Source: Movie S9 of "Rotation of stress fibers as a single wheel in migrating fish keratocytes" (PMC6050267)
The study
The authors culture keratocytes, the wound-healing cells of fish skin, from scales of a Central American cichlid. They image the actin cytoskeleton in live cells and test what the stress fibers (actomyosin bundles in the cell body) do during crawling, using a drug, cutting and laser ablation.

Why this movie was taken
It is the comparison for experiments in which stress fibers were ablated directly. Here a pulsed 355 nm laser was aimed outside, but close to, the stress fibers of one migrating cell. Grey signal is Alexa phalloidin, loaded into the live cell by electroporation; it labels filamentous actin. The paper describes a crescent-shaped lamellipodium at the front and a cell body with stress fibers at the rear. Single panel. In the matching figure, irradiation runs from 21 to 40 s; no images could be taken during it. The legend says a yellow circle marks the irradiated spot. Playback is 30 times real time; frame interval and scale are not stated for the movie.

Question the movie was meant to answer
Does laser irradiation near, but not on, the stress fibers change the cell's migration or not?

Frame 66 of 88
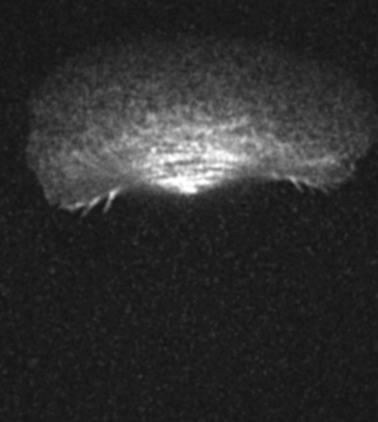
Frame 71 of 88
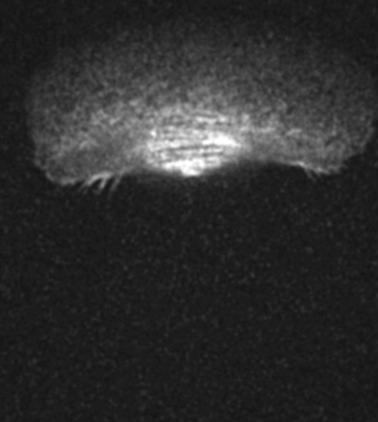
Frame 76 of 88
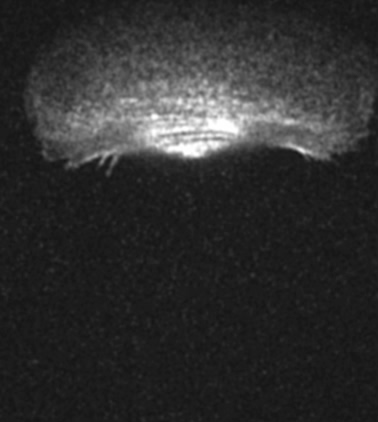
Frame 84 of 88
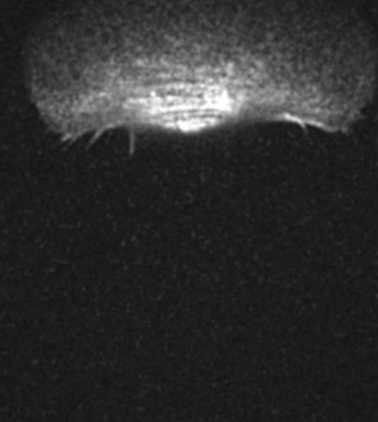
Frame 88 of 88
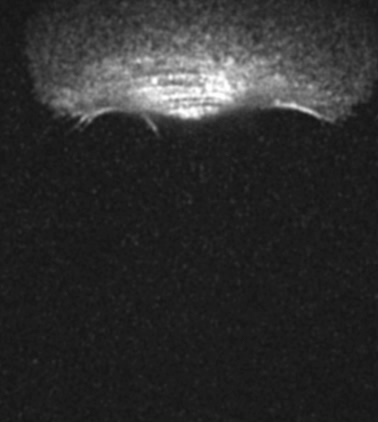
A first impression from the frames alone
A retraction fiber travels along the rear margin toward the body and swings past the crawling axis. Seen: the base slides steadily from the corner toward the midline, faster in the last frames. The tip also moves forward and medially, the fiber looks slightly bent at frame 85, and by 88 its tip lies nearer the midline than its base. A passive tether with a fixed tip would not carry its tip medially, and a free one dragged through fluid should trail straight behind. Inference: inward flow of the rear cortex may transport the base, while release of tension, a slipping attachment or bending stiffness swings the tip. This could be a natural tracer of cortical flow toward the midline along the rear edge.

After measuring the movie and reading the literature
Trailing cell fiber slides inward, then flips over
In one crawling fish skin cell, thin actin fibers trailing from the rear corners slide inward along the back edge, and one of them abruptly swings over, within a few frames, to point toward the cell body; why it swings was not tested.

What is missing comes first: no adhesion marker, cortical speckles, height series or drug exists for this fiber, so the cause of its swing is untested. The swing toward the body was seen once, in one fiber of one cell, and of three swings in three cells it is the only one in that direction.

As a keratocyte crawls, its rear corners pull out thin actin-filled retraction fibers. The first reader saw one slide inward along the rear edge and swing over, and the pixels bear this out. It is one object, traceable from the left corner in frame 62 to its last appearance in 88. Until frame 82 it is carried inward at a nearly constant slant, 20-26 degrees toward the corner, while its tip moves forward almost as fast as the cell. It is not tied to a fixed spot, unless the stage itself moved, which could not be excluded along the crawling axis. Between frames 82 and 84 the slant goes from -24 to -2 degrees; by 87 it is +10, and in 88, by eye, it clearly points toward the body. The tip outruns the base, while length and brightness hold. The slight bend is within noise.

The sliding is ordinary. Four of four quantified fibers, on both sides, drift toward the midline, so it is not peculiar to the irradiated side, and it recurs in S5 and, less clearly, S4. Inward actin flow at the keratocyte rear (PMC3086868) and lateral movement of filopodia and retraction fibers toward the cell body (PMC2910478) are published.

The swing is rarer. The previous inner fiber of this cell vanished without it, and the inner right fiber of S5 keeps its slant. A fiber in S8 turned abruptly and a faint one in S5 folded over, both away from the body. A constant angle followed by a sudden turn favours release of a slipping tip, by inference. Release alone does not explain the overshoot; body rotation or sticking to the flank might. One event cannot separate these, nor exclude late laser damage.

Its use as a tracer of cortical flow is not shown. Fig. 5G prints the fiber at 140 and 160 s without comment and before the overshoot. Verdict: a true observation, a known kind of motion, with one unexplained flip.

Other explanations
1. Substrate-fixed passive tether: rejected (under 5%). The tip moves forward about 3 px/frame and medially 1-5 px/frame. Caveat: stage motion cannot be measured independently. Static speckles may be fixed camera pattern, and an out-of-focus spot ahead of the cell moved 2-3 px/frame forward. Drift along the crawling axis would weaken the forward-motion argument but not the medial one.

2. A different fiber at 88 than at 80: rejected (under 3%); continuous frames and kymograph.

3. Rotation of the cell body (the paper's 'wheel') carries the base onto the flank and turns the fiber: about 20%. For: acceleration begins as the base nears the body; the paper shows the body rotating. Against: no dimming or shortening; other fibers near the body turned away.

4. Tip or shaft sticks to the side of the cell body: about 10%. At 88 the fiber leans toward the flank; no contact is seen.

5. Active filopodial twist or bending: about 5%; no repeated motion seen, not tested.

6. Laser damage: unlikely for the sliding (present on both sides of S9 and in unirradiated S5, S4). About 5% for the single swing, some 50 frames after the first post-irradiation image and on the irradiated side; one event cannot exclude it.

7. Fluid drag alone: about 5%; it predicts trailing straight back, not overshoot.

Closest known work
Nearest opened: PMC2910478 (by keyword). Filopodia, with retraction fibers included under the name, move laterally along the lamellipodium or toward the cell body and link front polymerization to myosin in the body. Same: lateral transport of actin bundles toward the body. Differs: lamellipodial bundles; the passages read describe no flip of a rear fiber. What is left as new: one rear fiber flipping past the axis.

PMC3086868 (opened by keyword): keratocyte actin flows inward from the boundary, fastest at the rear, and in the model adhesions are swept inward at low adhesion strength. Same: a ready cause for the drift. Differs: no retraction fiber tracking in the passages returned.

PMC12582641 (opened by keyword), same system, review: rear stress-fiber contraction detaches adhesions and turns the body. Differs: no trailing fibers in the passages read.

PMC7296148 and PMC8960877 (search openings only, not opened): filopodia as stiff rods drifting with actin backflow; filopodia rotating by actin twist.

Inward sliding of adhesions at keratocyte rear flanks is, from memory, classic work of the 1990s that I could not open: a lead only.

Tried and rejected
Rear-edge kymograph for S5: its band missed fibers plain by eye, so it is not used as a negative. Automatic base at frame 88 failed. Stage drift: static-speckle test ambiguous, and a spot ahead moved forward with the cell. S8, S4 and the S5 left flank were read by eye only, not tracked. Searches for keratocyte force transmission and rear sliding did not return the classic papers. Use as a flow tracer: not supported; no speckles were followed and the fiber speeds up as it swings.

